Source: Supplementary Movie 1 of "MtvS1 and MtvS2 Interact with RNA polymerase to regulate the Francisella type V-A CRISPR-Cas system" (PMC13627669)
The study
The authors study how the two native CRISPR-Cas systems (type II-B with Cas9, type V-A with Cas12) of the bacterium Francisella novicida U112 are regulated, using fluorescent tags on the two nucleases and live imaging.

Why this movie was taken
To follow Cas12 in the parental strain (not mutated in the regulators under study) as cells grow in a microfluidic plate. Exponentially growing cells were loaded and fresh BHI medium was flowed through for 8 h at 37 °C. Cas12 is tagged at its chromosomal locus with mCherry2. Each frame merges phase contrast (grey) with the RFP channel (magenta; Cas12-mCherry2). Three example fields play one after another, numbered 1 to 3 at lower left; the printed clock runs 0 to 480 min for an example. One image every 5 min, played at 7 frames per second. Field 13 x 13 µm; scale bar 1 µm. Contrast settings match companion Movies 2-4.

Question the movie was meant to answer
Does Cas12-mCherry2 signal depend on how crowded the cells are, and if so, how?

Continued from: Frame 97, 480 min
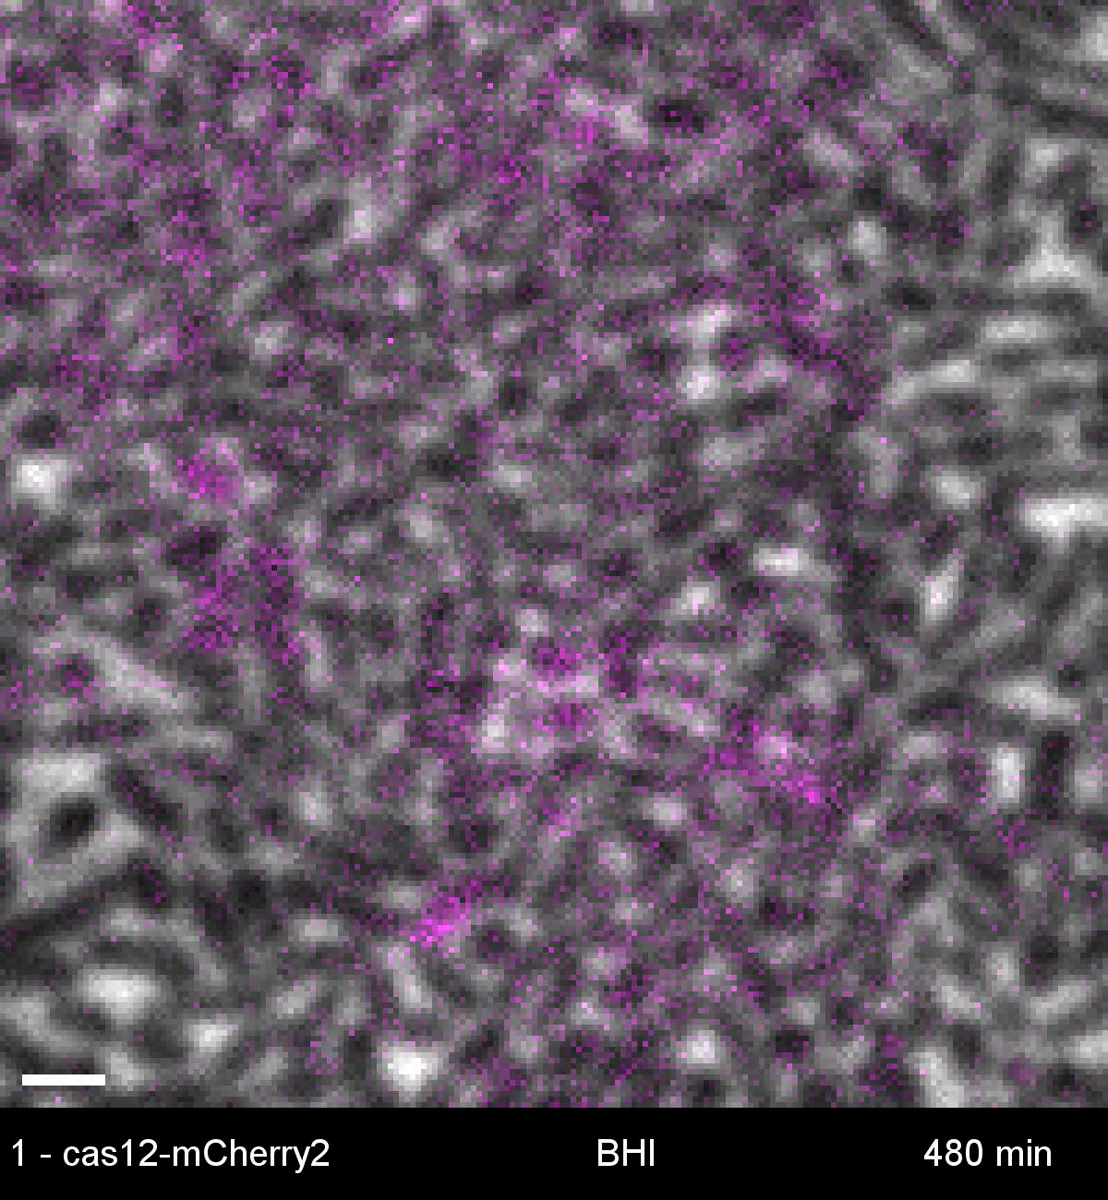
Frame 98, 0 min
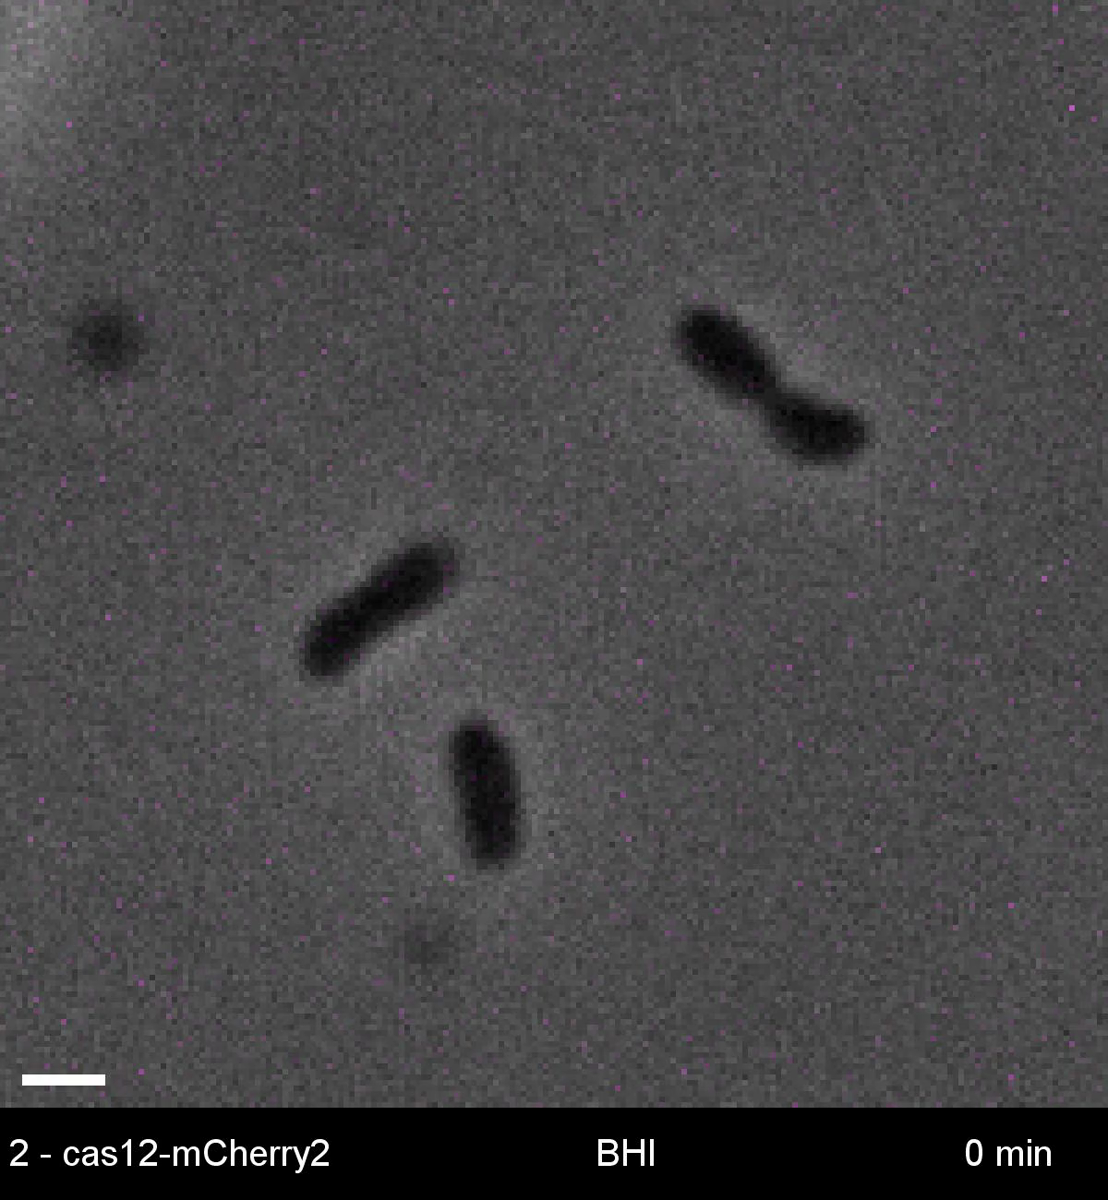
The clock resets because a second field begins here, so the missing Cas12 signal reflects a new sparse population, not loss of the protein from the crowd. These founders are again in active growth: two daughters about 1.4 µm long remain joined at a deep constriction and bend into a shallow V, a bent rod of about 2.4 µm with a slight mid-cell notch is probably nearing division, and a third is about 1.8 µm long. Two faint round shadows may be out-of-focus or upright cells, or debris.

No rod carries Cas12-mCherry2 above the background speckle, matching the first field's sparse start and its low-Cas12 state.

With about half as many founders, this field offers a useful test. If local packing triggers the rise, Cas12 should probably appear about one doubling later than the first field's 365–375 min, unless incoming cells fill the gap. A rise at the same clock time despite looser packing would instead point to elapsed time or chamber-wide conditions.

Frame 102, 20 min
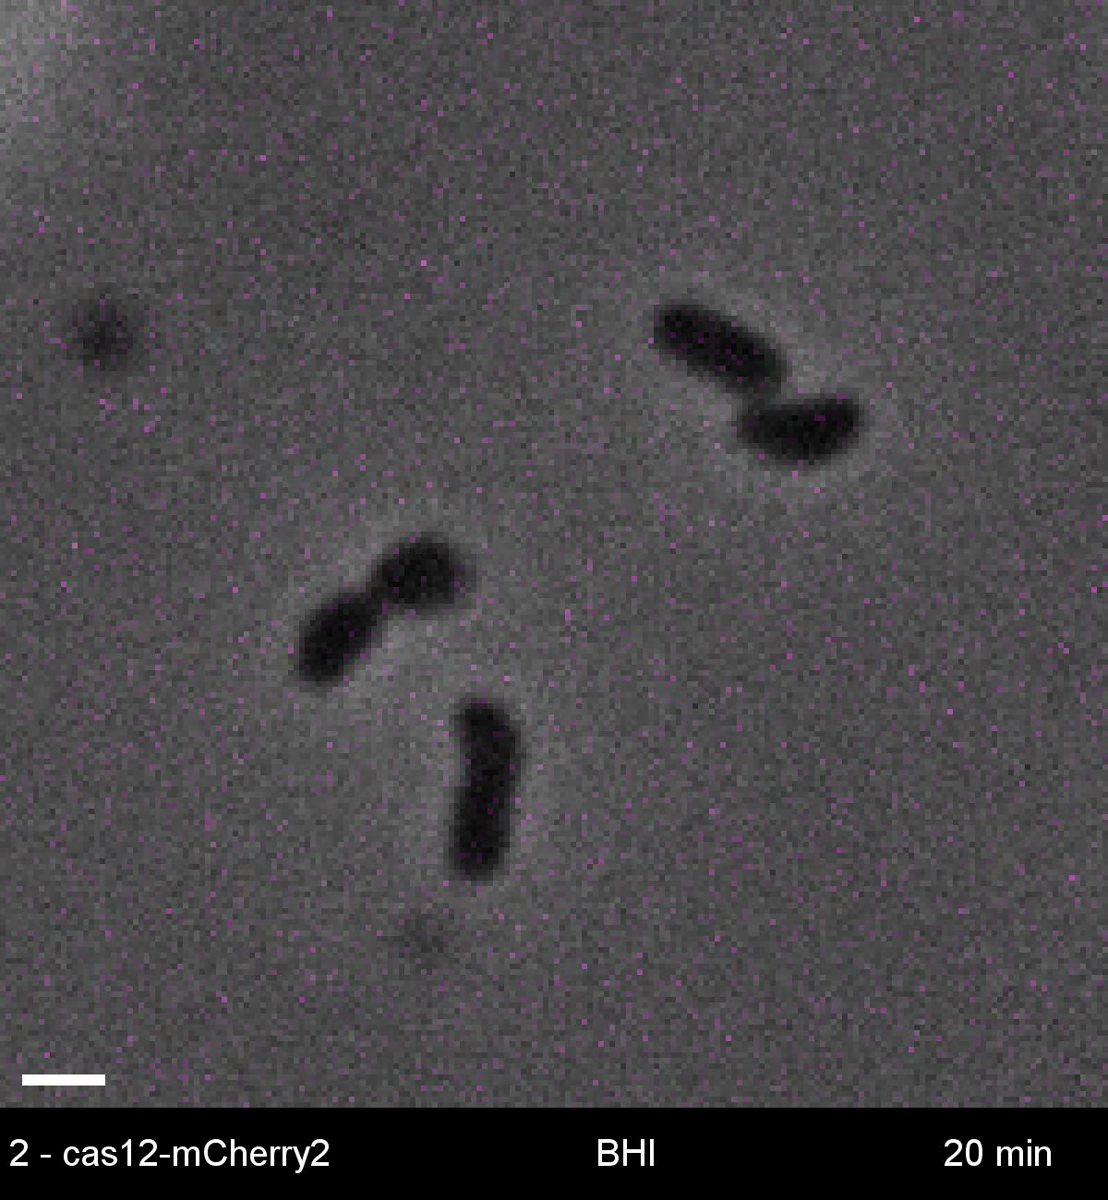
The founders are growing and completing divisions without detectable Cas12. The bent rod goes from a slight notch to a clear waist within 5 min and a deep constriction by 10 min, confirming that it was near division. Its daughters now bend at their junction, though a last envelope link may remain. Septum closure, probably driven by FtsZ-directed wall synthesis, therefore takes only minutes here, late in a much longer growth phase. The older pair pivots and partly slides past itself by 10 min, suggesting that its link has loosened or broken, and both daughters elongate. The third rod lengthens from about 1.8 to 2.2 µm and begins to bend, roughly consistent with the first field's hourly doubling.

The two round shadows neither grow nor divide, making debris or inactive cells more likely.

mCherry2-channel speckle rises at 5 min but covers medium and cells alike, so it is background. Any Cas12 made is probably being kept below detection by low synthesis and growth dilution.

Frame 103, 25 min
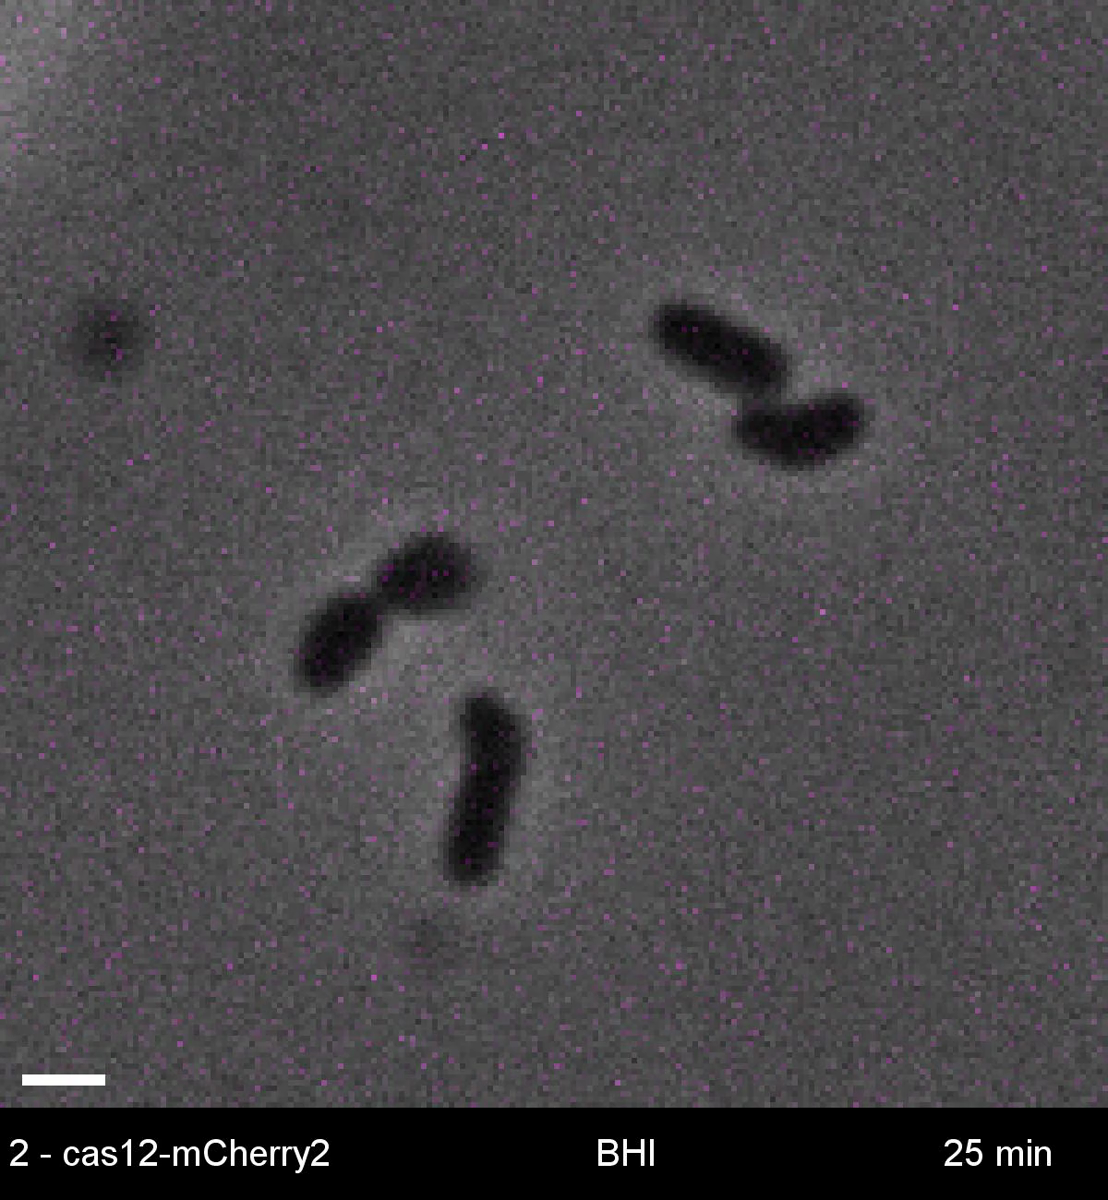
The founders keep elongating, but no division is completed in these five minutes and Cas12 stays undetectable. The third rod lengthens slightly, to about 2.3 µm, roughly the 6% expected from hourly doubling, although so small a change is near the measurement limit. It is now close to the 2.4 µm at which the other bent rod showed its first notch. This rod has no clear mid-cell waist yet, and its bend lies nearer one end, so curvature alone does not mark a septum. It is probably still building sidewall before the divisome begins to constrict.

The newest daughters still touch at their poles and have pivoted a little; they may remain linked by envelope or simply adhere. In the older pair, one daughter appears more bent, with a shallow indentation on its inner side, but that could be curvature rather than early constriction.

Cas12-mCherry2-channel speckle remains no stronger over cells than over medium, consistent with low Cas12 during sparse growth.

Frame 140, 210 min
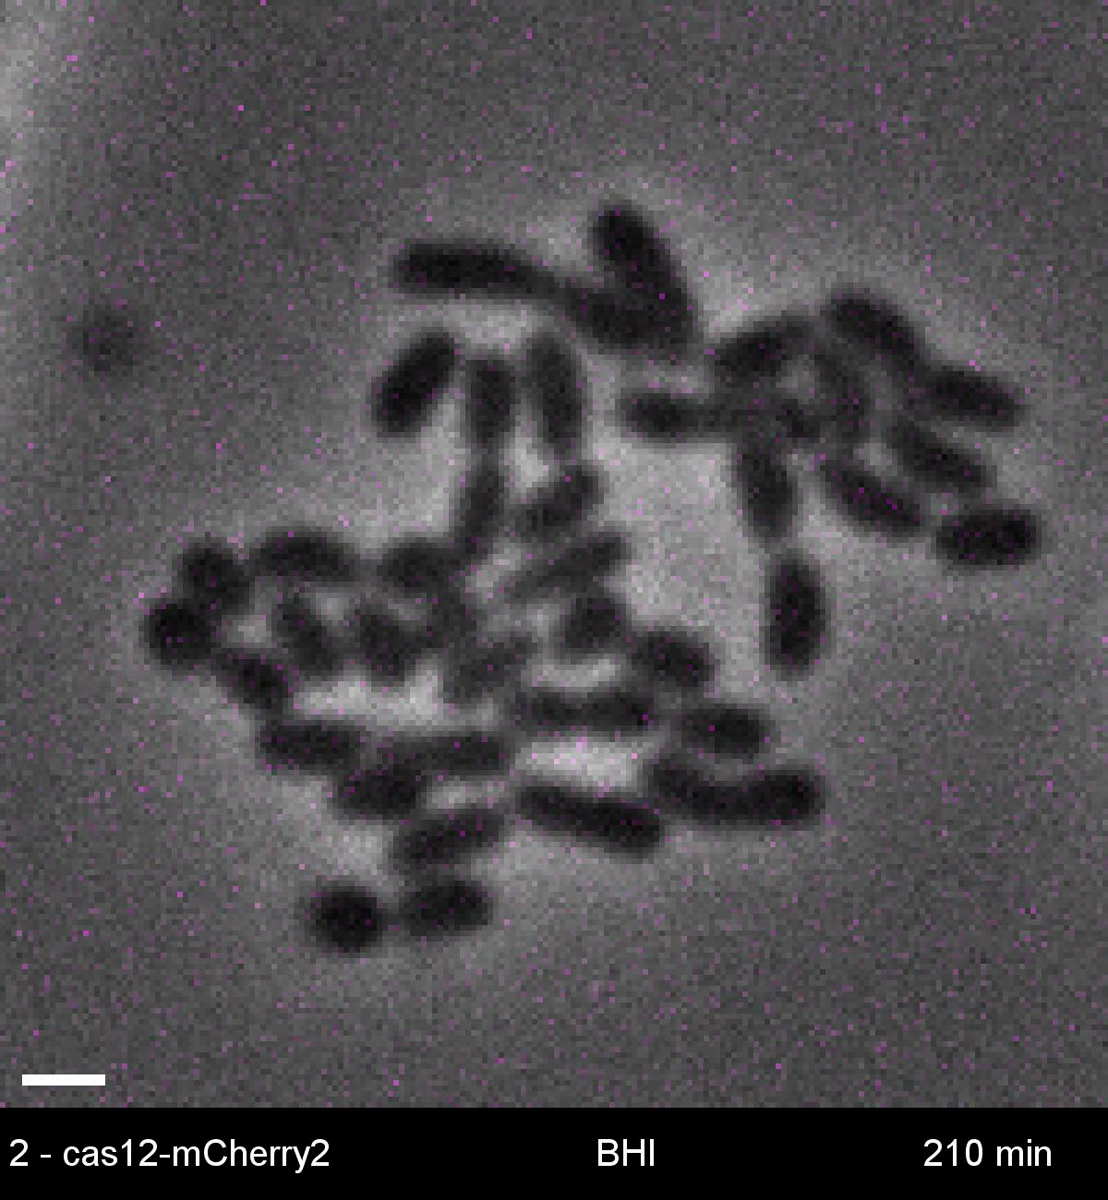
The founders have multiplied to roughly 45 cells, still without detectable Cas12. Five cells reaching that number in 185 min means about three doublings, matching the first field's hourly pace. The first round is nearly synchronous: all five founders are longer at 55 min and have divided by 85 min. The indented daughter stays a single curved rod at 55 min, so that indentation was probably curvature, not constriction.

Daughters first form end-to-end chains. As they elongate, the joints bend and rods fold alongside one another, and by 180 min the separate lineages meet, leaving a pocket of medium between them. The outer end of the lowest rod's lineage blurs from about 125 min and stays blurred through 180 min, probably because a cell there tilts out of the focal plane. By 210 min a compact round profile lies at that end, probably the same cell or its daughter standing upright.

Cas12-mCherry2-channel speckle is no stronger over touching cells than over medium, so contact alone again fails to raise Cas12, and growth dilution continues. This population trails the first by just under one doubling, so the timing test still stands.

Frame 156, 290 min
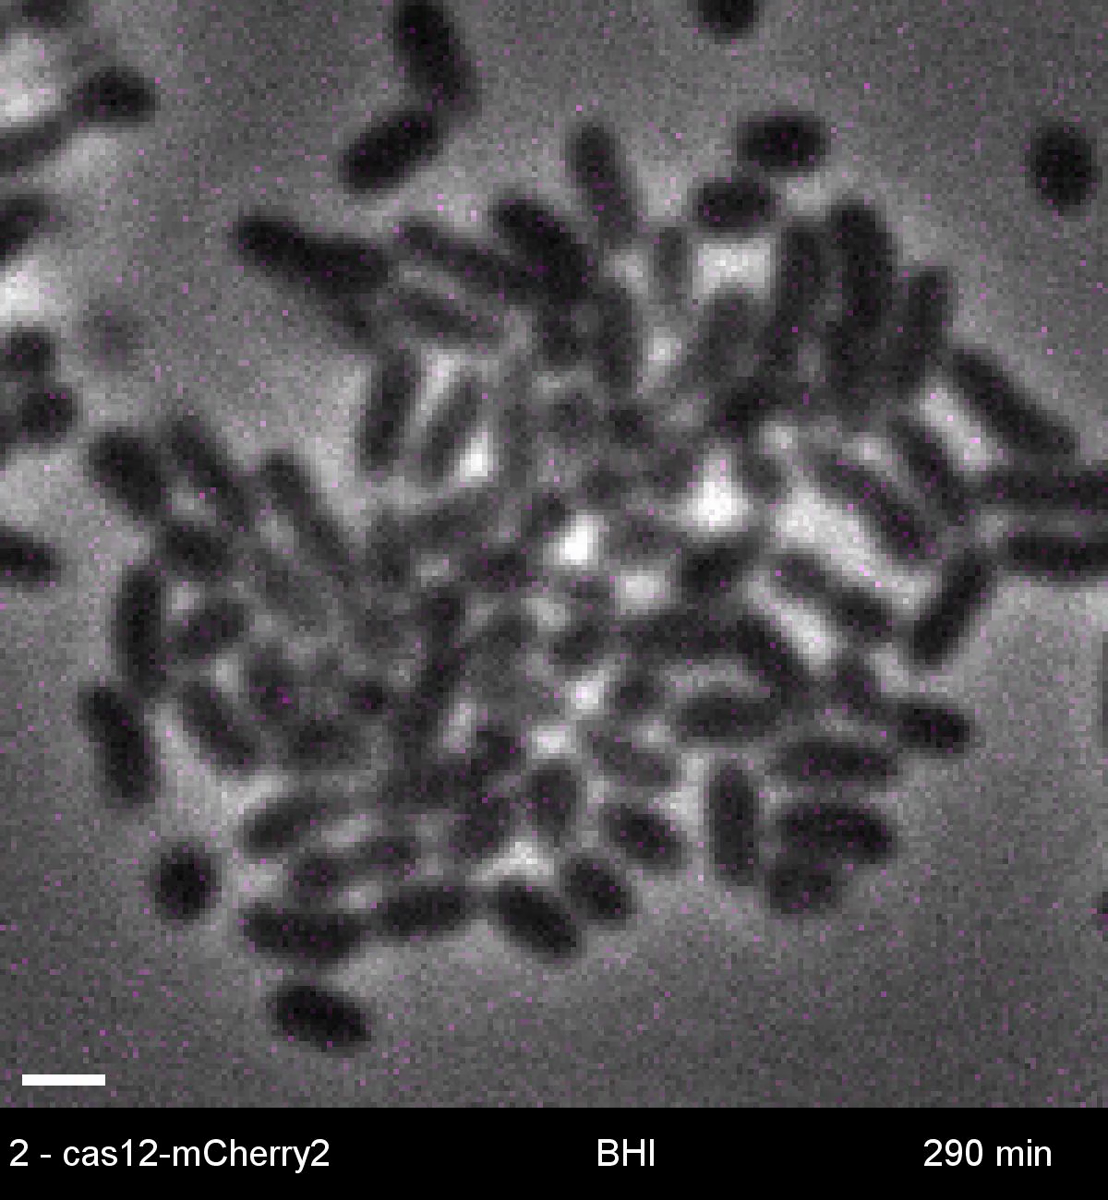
The founders' descendants are merging into one crowded microcolony while growing at nearly full speed, and Cas12 remains undetectable. About 45 cells become roughly a hundred in 80 min, close to the earlier hourly doubling. A rod bordering the medium pocket lengthens from about 1.4 to 2.2 µm by 250 min and appears to have divided by 265 min. Such growth breaks the pocket into small gaps. Where lineages press together, rods blur and cross from about 250 min, probably tilting or overlapping, while rim cells stay sharp.

Two rods appear in open medium by 235 min, probably carried in by flow. Both lengthen and divide by 290 min, showing that conditions outside the cluster still support growth. A neighbouring group also enters at the edge.

Cas12-mCherry2-channel speckle does not concentrate over cells, fitting continued growth dilution with little synthesis. The cluster resembles the first field near 250 min, so a packing trigger would now predict a rise around 405–415 min, or earlier if newcomers speed crowding.

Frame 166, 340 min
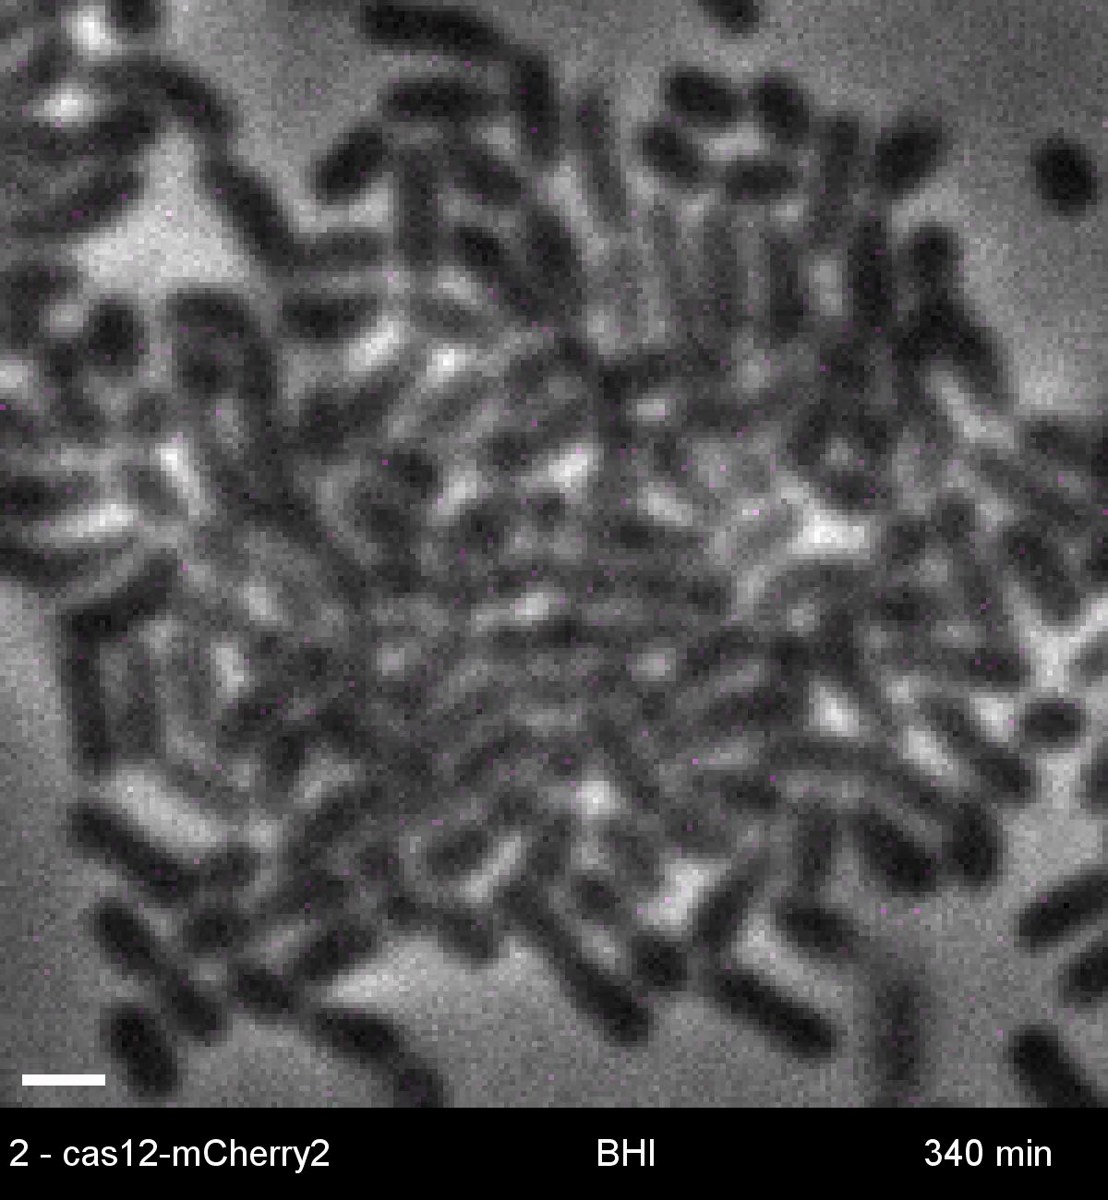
The microcolony is still growing at nearly full pace and has fused with the neighbouring group, while Cas12 stays undetectable. At the rim, two neighbouring rods lengthen, bow around a slit of medium and divide almost together between 330 and 340 min, giving four cells from two in 50 min. Such growth closes the bay between the groups, leaving a triangular pocket bridged on one side by a daughter cell. That daughter lengthens from about 0.8 to 1.7 µm in 40 min, slightly fast for elongation alone, so it probably also tipped flat.

Many interior profiles look short or round at 305–315 min but elongate and align in bands by 330–340 min. Cells therefore seem to keep reorienting, through growth pressure, rather than steadily stacking, though a focus shift could contribute.

Cas12-mCherry2-channel speckle falls to about a third between 300 and 310 min, over open medium too and at the same clock time as in the first field, so this is a background change and says nothing about packing. The little that remains is slightly denser over packed cells than over medium, possibly autofluorescence, and no cell fills with signal. Fast growth probably keeps dilution high. Because neighbours are speeding the crowding, a packing-triggered rise could now come somewhat before 405 min.

